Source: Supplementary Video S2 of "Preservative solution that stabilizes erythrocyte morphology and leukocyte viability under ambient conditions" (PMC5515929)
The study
The authors look for additives for keeping human blood cells at room temperature for several days. One part stores purified neutrophils from healthy donors in culture medium (IMDM/20% FBS, 21 °C, dark) with or without the caspase inhibitor Q-VD-OPh, then tests their function.

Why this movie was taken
It shows the untreated control (no inhibitor). The caption says 96 h of storage, but the main text cites the videos beside its 72 h data, so the storage time is slightly uncertain. Single grayscale view, 10x time-lapse; no fluorescent marker is described for this assay. In the device, a main channel with cell capture traps (the rows of small arches) is connected on both sides to arrays of parallel side channels (10 × 6 µm cross-section, 350 µm long). The device was primed with fMLP (100 nM) and fibronectin, then the main channel was washed out to make a chemoattractant gradient. Imaging began just after loading, at 37 °C and 5% CO2; recordings lasted 3 h. No frame interval, clock or scale bar is given.

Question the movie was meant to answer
Do neutrophils stored without inhibitor migrate in the gradient, and if so how many, where and how fast?

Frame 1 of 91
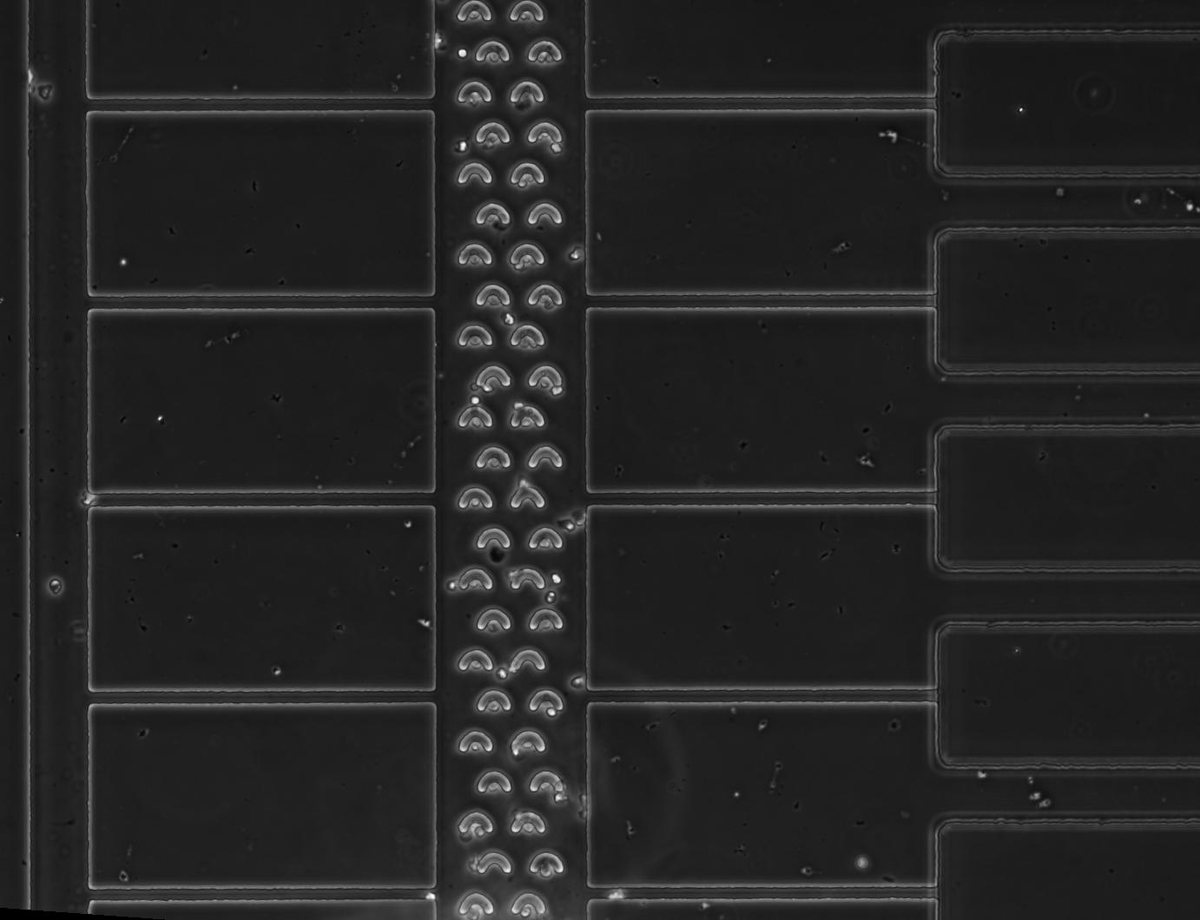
Human neutrophils stored at room temperature without a caspase inhibitor are being asked whether they can still crawl up a chemoattractant gradient. A healthy neutrophil senses fMLP through formyl peptide receptors, G-protein-coupled receptors that drive actin assembly at the front and myosin contraction at the rear. It can then squeeze its lobed nucleus through a 10 × 6 µm channel; healthy cells moving spontaneously in a related device averaged about 21 µm/min (PMC6177179). Here the traps hold cells in the washed main channel, while fMLP should remain higher along the side channels, so entry into these channels reports polarisation, deformability and directed motion together. In ordinary culture about 90% of unprotected neutrophils were apoptotic by 48 h, and the few left at 72 h did not move (PMC11706505). Cooler storage should slow this, but many of these cells could be dying.

At the start, cells are few and scattered, mostly in or beside the traps. Many are small, round and highly refractile, and some sit in irregular clumps, which fits quiescent, dying or fragmented cells; phase contrast alone cannot separate these. A few lie near side-channel mouths, including bright material at the lowest ones, but the channel lengths look essentially empty. Material already in the outer spaces cannot be counted as migration. One still frame cannot show who is motile, so this is the baseline.

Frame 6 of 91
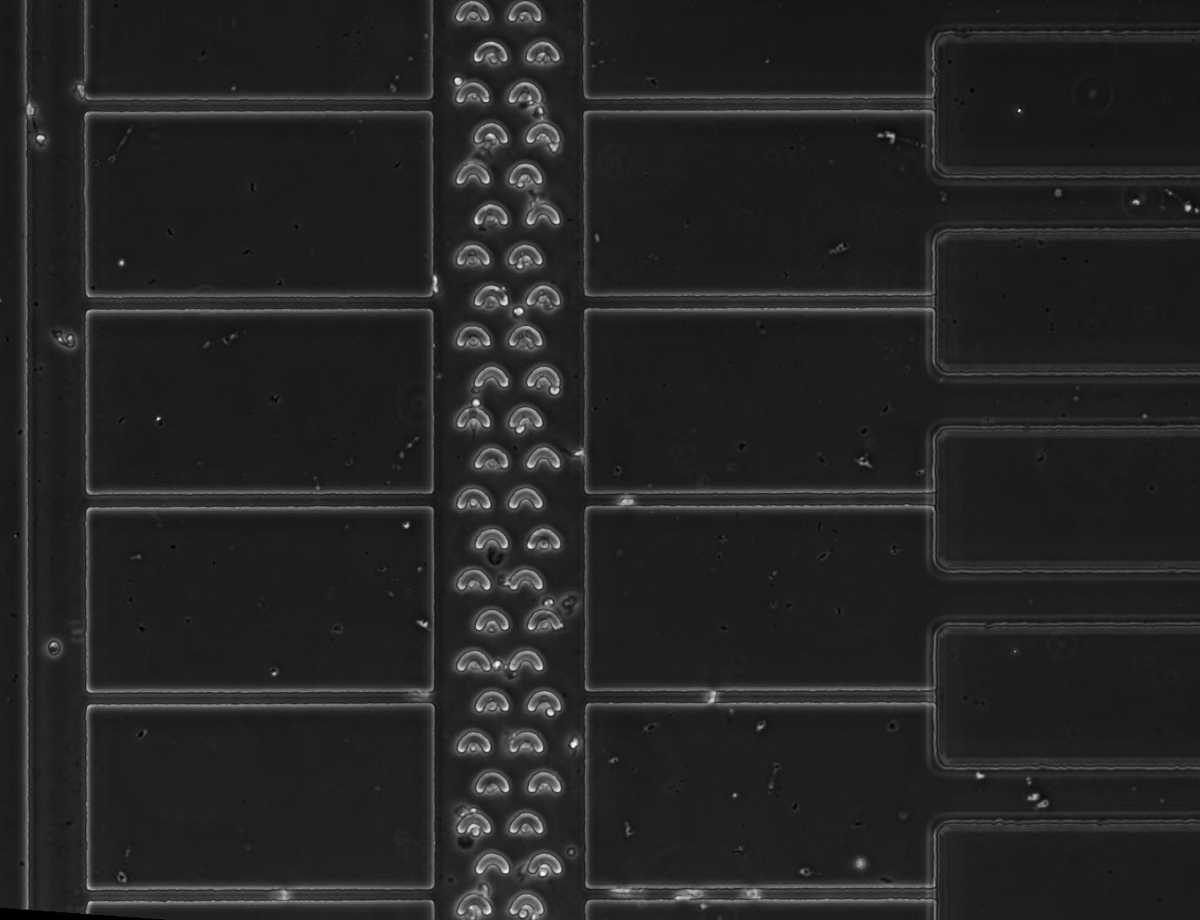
A fraction of these unprotected stored neutrophils can still polarise, deform and migrate. By now about seven cells lie in the side channels, on both sides of the main channel. One followed from its mouth into a right-hand channel advances outward steadily without reversing. Scaled to the 350 µm channel length, and assuming the 91 frames span 3 h (about 2 min each), it moves at roughly 15 µm/min, a little below the healthy average. On the opposite side, a cell in the lowest channel travels outward at a similar pace, while the lowest right-hand channel holds a short train of cells. The cells enter one at a time and lengthen and shorten as they go, so fMLP-biased actin protrusion and rear contraction probably drive this. Outward flow from the freshly loaded main channel would also carry material to both sides, and cannot be excluded yet.

Other cells shift along the main-channel walls between traps before entering, which suggests local searching. Several round, refractile cells stay in the traps, probably quiescent or dying. Cells in the left outer space also move, but their origin is uncertain. The bright material at the lowest mouths was at least partly migrating cells.

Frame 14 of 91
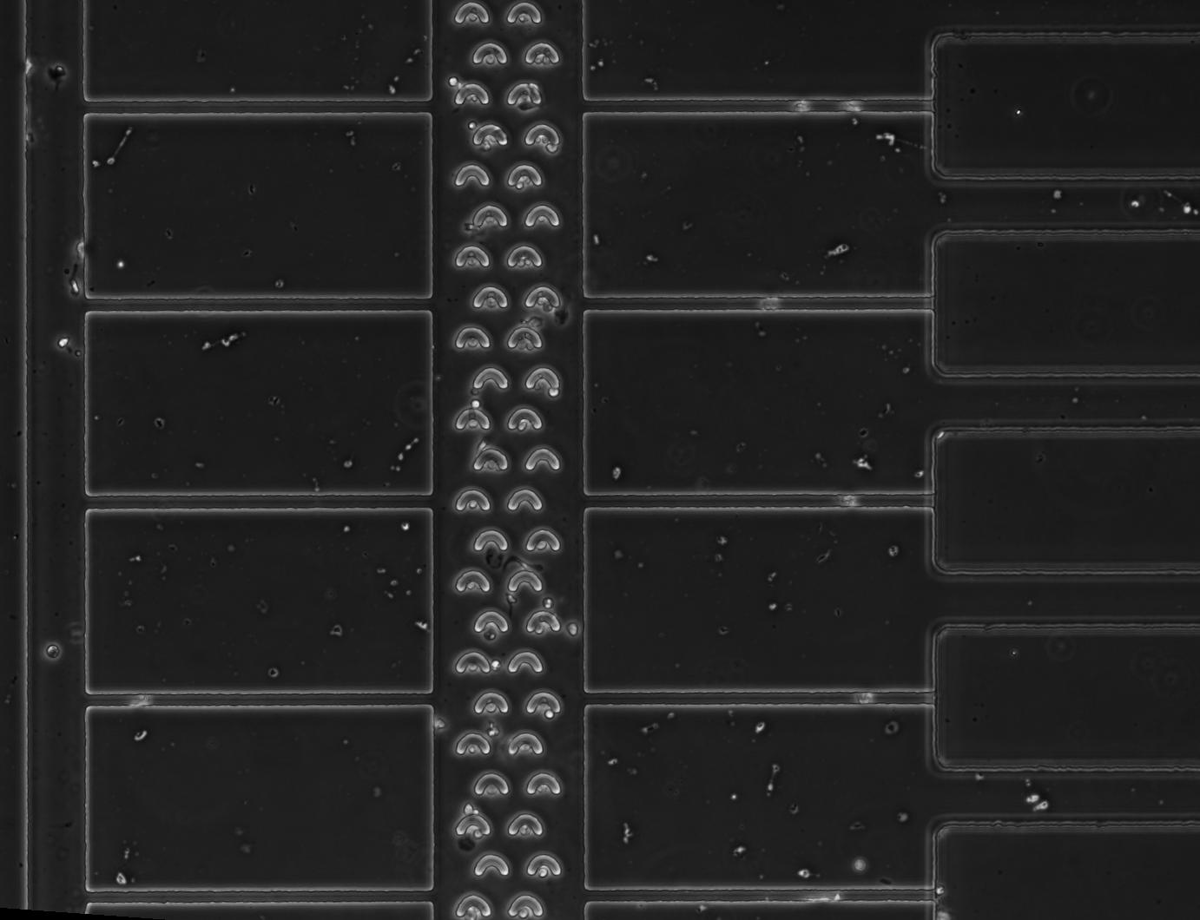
Neutrophils that kept their motility are now moving through the whole length of the channels without reversing, so they can sustain polarity as well as enter. In two right-hand channels the leading cells reach the far end and leave within about seven frames, each followed by a second cell. The upper two right-hand channels, empty before, have recruited three cells, one seen pausing flattened at the mouth before squeezing in. The lowest train has largely emptied outward. On the left, the lowest cell has already left into the outer space and a second is nearing its exit.

At an assumed 2 min per frame, tracked cells cover about 17–27 µm/min, and individual cells have sped up: the lowest left-hand cell went from about 15 to 27 µm/min along its own channel. In the lowest right-hand channel the last cell falls behind while its neighbours run ahead. Unequal speeds within one channel fit active crawling better than flow.

Confinement probably helps by holding actin growth at one front and myosin contraction at one rear. Followers may simply read the same fMLP; LTB4 relay between neutrophils is known elsewhere but untested here. More cells have chosen the right side, perhaps by chance or starting position. Meanwhile some round, refractile trap cells stay put, so the population remains functionally mixed.

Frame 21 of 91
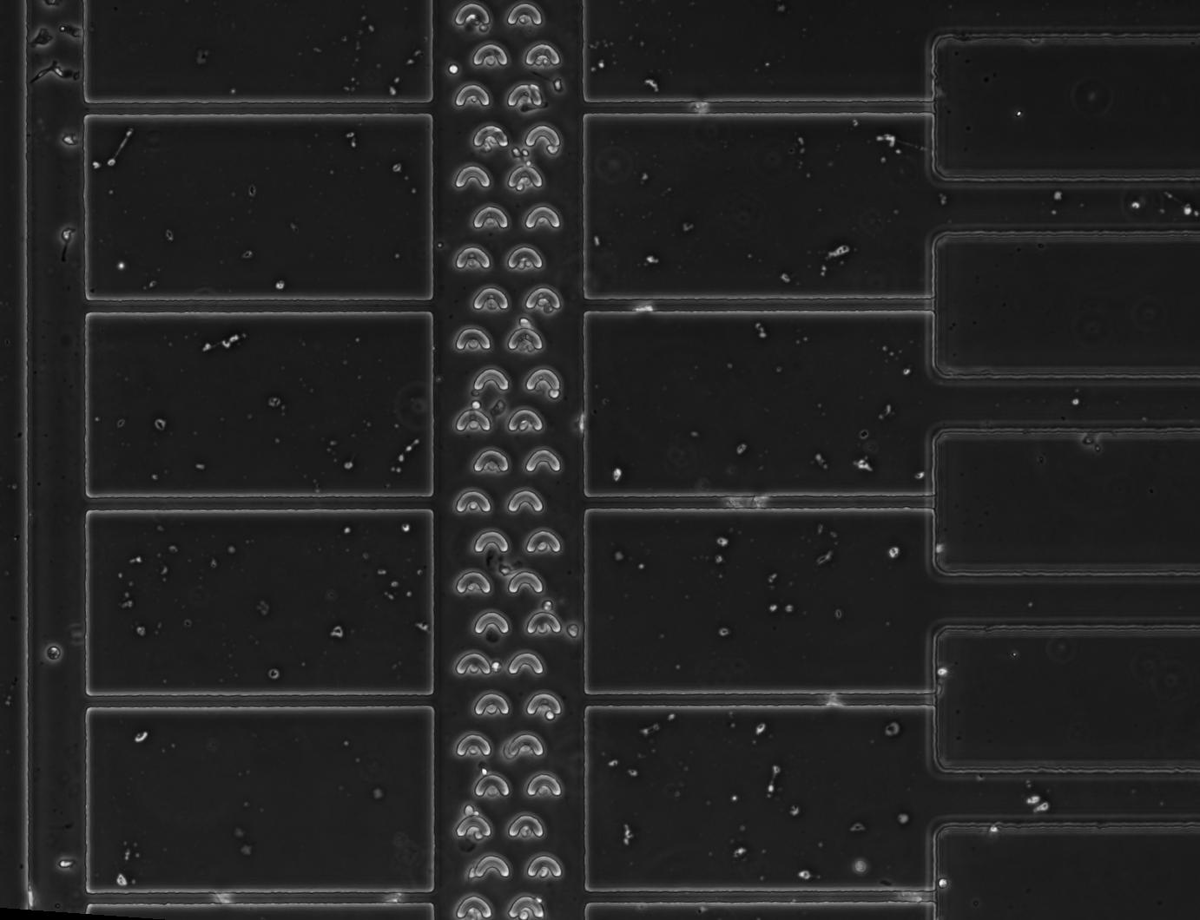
A second wave of stored neutrophils is now replacing the first on the right, while guidance on the left is changing direction. The leading cells in the upper four right-hand channels finish their passage and leave, and each channel then recruits one or two newcomers from the main channel. These advance outward at about 20–29 µm/min (assuming 2 min per frame), so fMLP guidance probably persists on this side. In the third channel the follower gains on its leader, halving their gap; it may simply have stronger actin-driven protrusion. The last cell of the lowest train stops just inside its exit. Beyond the third exit, one flattened cell creeps along the chamber wall more slowly, probably because it has lost confinement and steep guidance.

On the left, one more cell leaves outward. Then, in the lowest channel, a cell from the outer space enters and heads inward at over 30 µm/min, while a cell that had come about 55 µm in from the main channel stops and turns back. The two are still far apart, so collision does not explain the turn; the local fMLP gradient has probably flattened or reversed. Two small round bodies also pass inward through the upper two left channels, one steadily at about 30 µm/min, without visible polarity. They may be fragments carried by a slow inward flow, which could add to the effect.

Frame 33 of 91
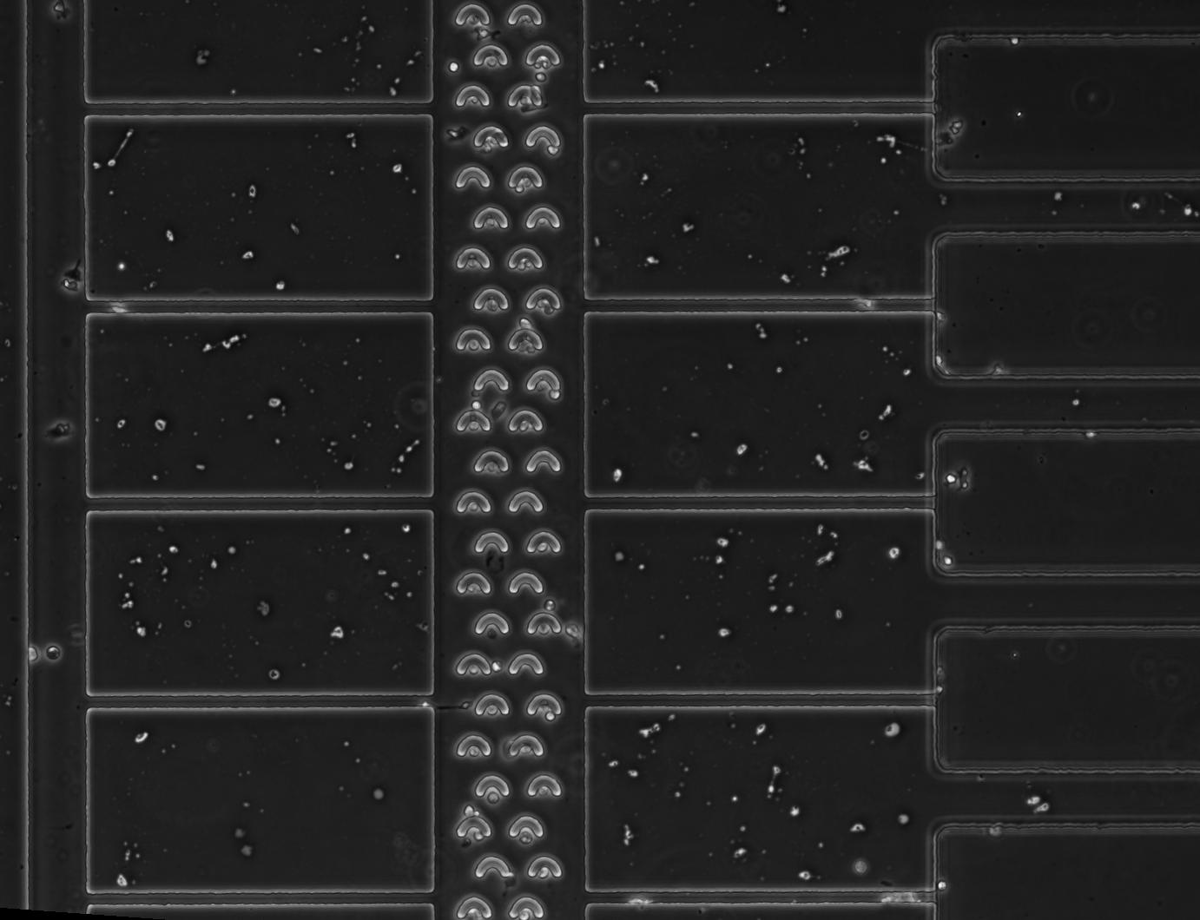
Neutrophil traffic now differs between the two sides. On the right, successive cells still cross outward and leave the upper three channels at about 21–36 µm/min (assuming 2 min per frame), and another runs down the lowest channel to the stalled cell. Recruitment is thinning, though: the first, third and fourth channels are now empty. In the second channel, a fast follower closes on its leader and the two meet; one then leaves, and the cell that remains creeps at only about 6 µm/min. A leader can probably obstruct a follower, or both may have lost polarity briefly.

On the left, all movement through the channels is now inward. The cell in the lowest channel completes its run to the main channel, as its neighbour backs out of the same mouth. A second crosses the uppermost channel at about 34 µm/min and also arrives, and another now sits just inside the outer end of the second channel. These cells may follow a weak or reversed fMLP gradient, or simply persist once confined. Left and right cells moving the same way would also fit some flow across the device, although unequal speeds within one channel still favour active crawling.

Several cells linger spread just beyond the right exits, probably because guidance is shallow there.

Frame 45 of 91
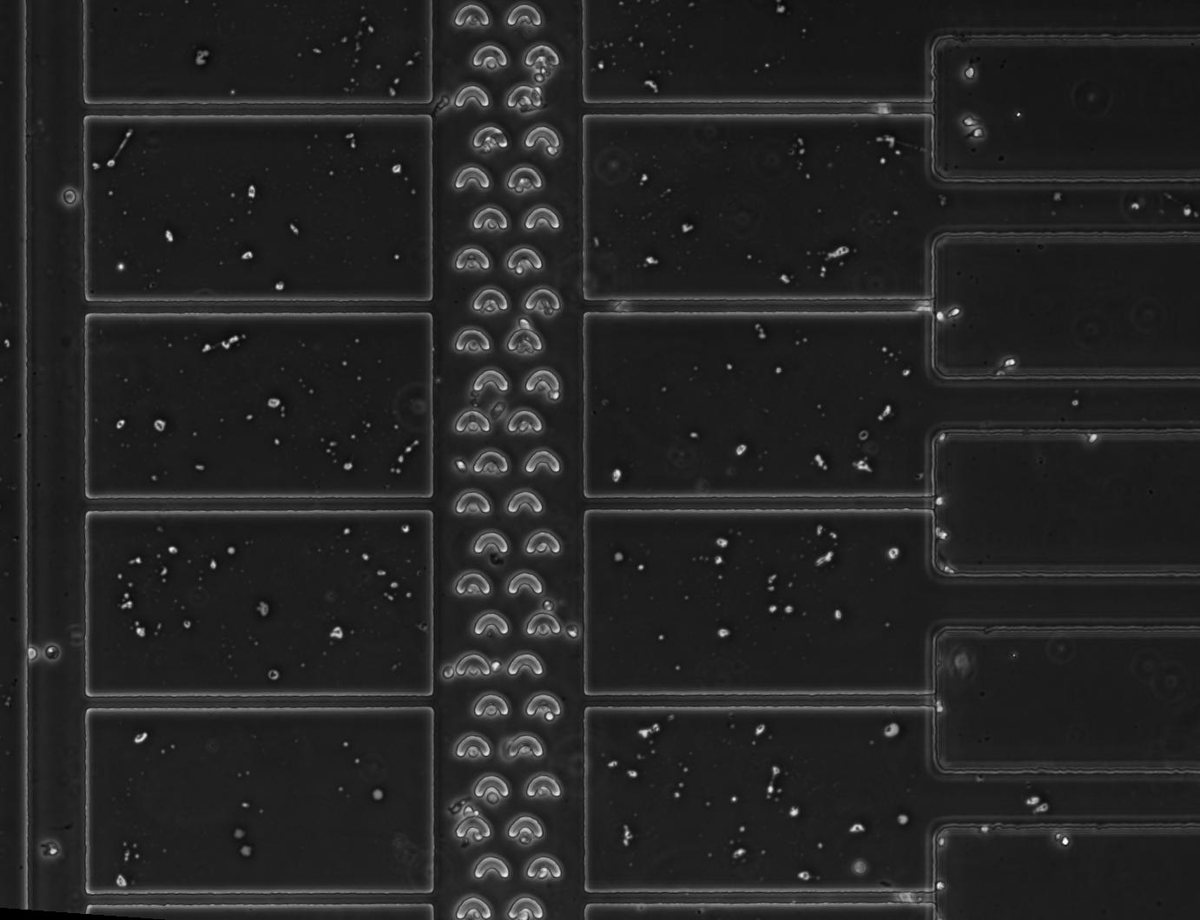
The two sides now guide neutrophils differently, although stored cells still polarise and crawl well. On the left, three cells from the outer space cross the upper two channels inward at about 30–40 µm/min (assuming 2 min per frame) and reach the main channel. Lower down, a cell enters about 65 µm from the main channel, trailing a long thin tether to a small body tens of micrometres behind, as if its rear had not fully retracted. It then backs out, so outward guidance on this side is probably lost or reversed.

On the right, fresh cells still cross outward in the second, third and lowest channels at up to about 38 µm/min, so outward guidance there persists. Yet one cell enters the first channel from its outer end and creeps inward at only 2–6 µm/min. This reversal, opposite to its neighbours, again argues against uniform flow.

Motility also fails late in passage: cells stall near the exits of the second and lowest right channels, and fast followers catch up. Crowding, weakened contraction or lost guidance could each explain this; the frames cannot separate them.

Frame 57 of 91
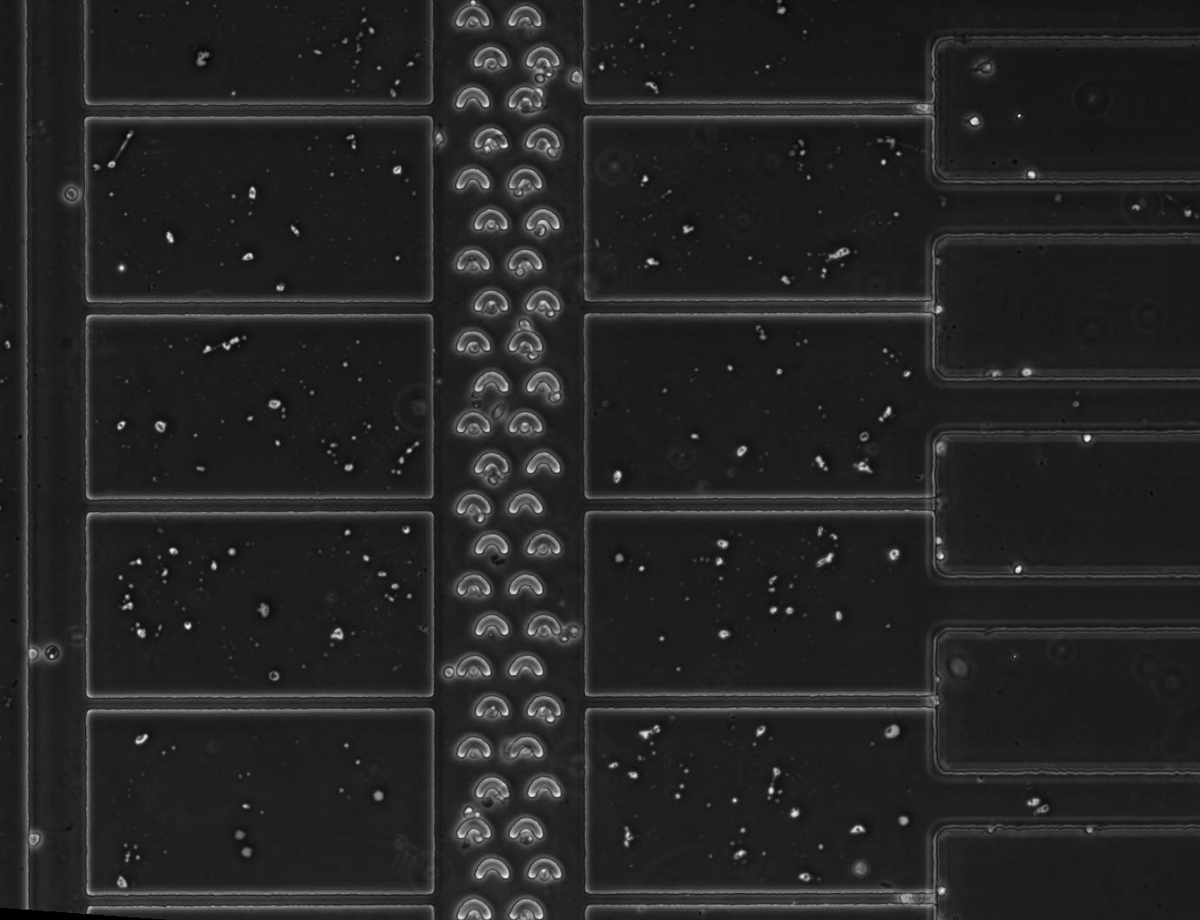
Recruitment into the channels has nearly stopped, and the neutrophils that have already crossed now mostly search locally. On the left, no cell is seen crossing; on the right, only one makes a long run, down the second channel at about 30–40 µm/min (assuming 2 min per frame), joining the stalled cell before that channel clears. So at least one stored cell still crawls outward at full speed. In the companion recording of inhibitor-treated cells, right-hand crossings are still frequent at this stage, and similar reservoir devices are modelled to hold their gradient for 10 h (PMC6422936). The slowdown therefore more likely reflects few responsive cells left in the traps, where round cells persist, than loss of fMLP, although the two devices may differ and receptor desensitisation remains possible.

The cell creeping inward in the first right channel gets almost 100 µm from the exit, then turns around, goes back outward at about 8–10 µm/min and slows at the exit. It has probably rebuilt its actin front at the opposite end. In neutrophil-like HL60 cells in channels, slow, weakly polarised cells are the ones that reverse most readily (PMC8595366), which fits this slow crawler. The lowest channel's stalled cell stays put.

Beyond the exits, cells wander at a few µm/min and alternate between spread and rounded, refractile shapes. One rounds, then spreads again, so rounding alone does not mean death.

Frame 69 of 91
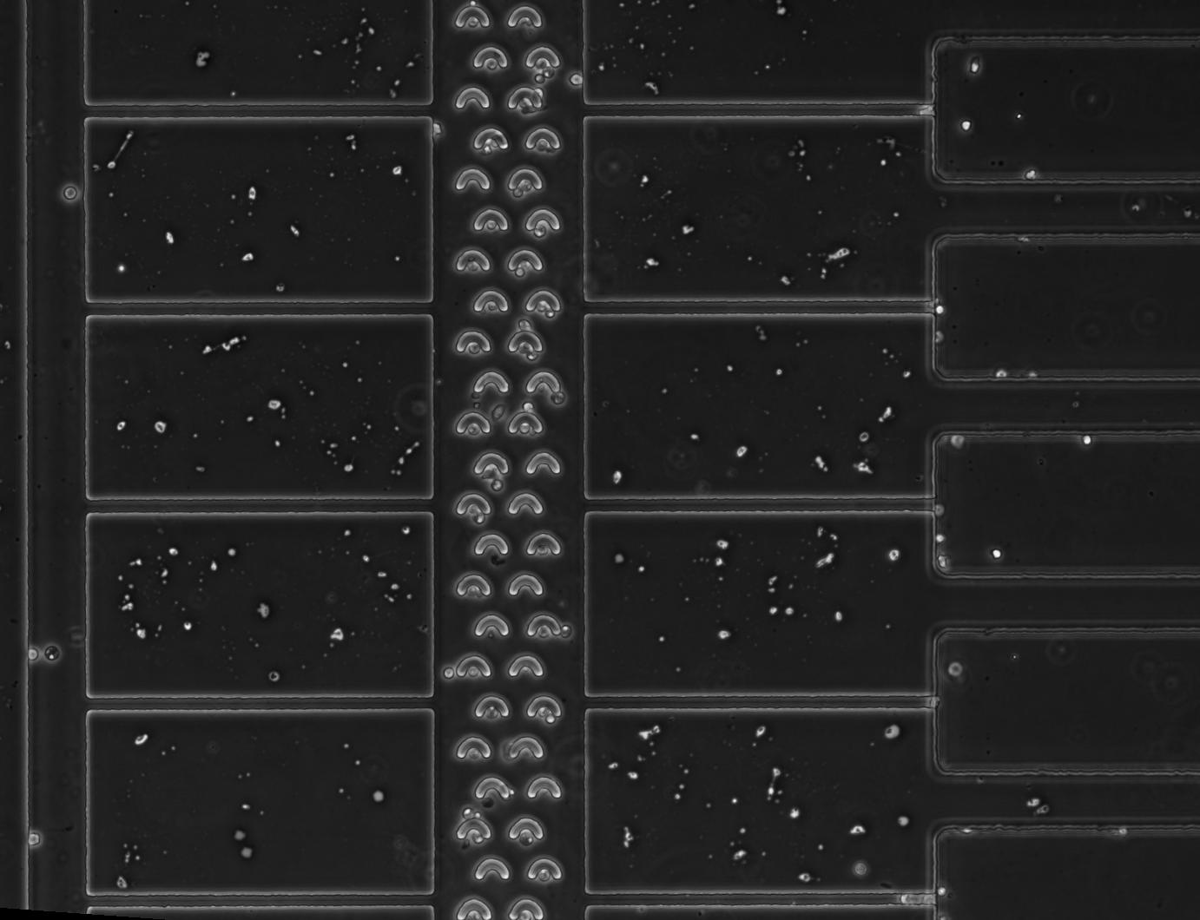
Directed passage through the channels has stopped: no neutrophil makes a full crossing on either side, though at earlier speeds one would need only about 10–12 min of these roughly 24 min (assuming 2 min per frame). Some cells remain active. One near the lower traps leaves its neighbour, and what is probably the same cell reappears nearly 140 µm along the main channel one frame later before settling at a trap. That jump is far faster than any crawling seen here, so it probably detached and drifted. Another shifts around the mouth of the uppermost left channel without committing. Inhibitor-treated cells in the companion recording still cross during this period, so a shortage of responsive cells seems likelier than a collapsed gradient; desensitised fMLP receptors are another possibility.

At the right exits, cells mostly hover. In the fourth channel one slips back into the end and out again repeatedly. The lowest channel's stalled cell stretches toward its exit, roughly doubling its length, but its rear stays where it was, so it protrudes without managing to contract and advance. Beyond the exits, cells creep at about 1–2 µm/min; one repeatedly spreads and rounds up, so its cytoskeleton is still active without stable polarity.

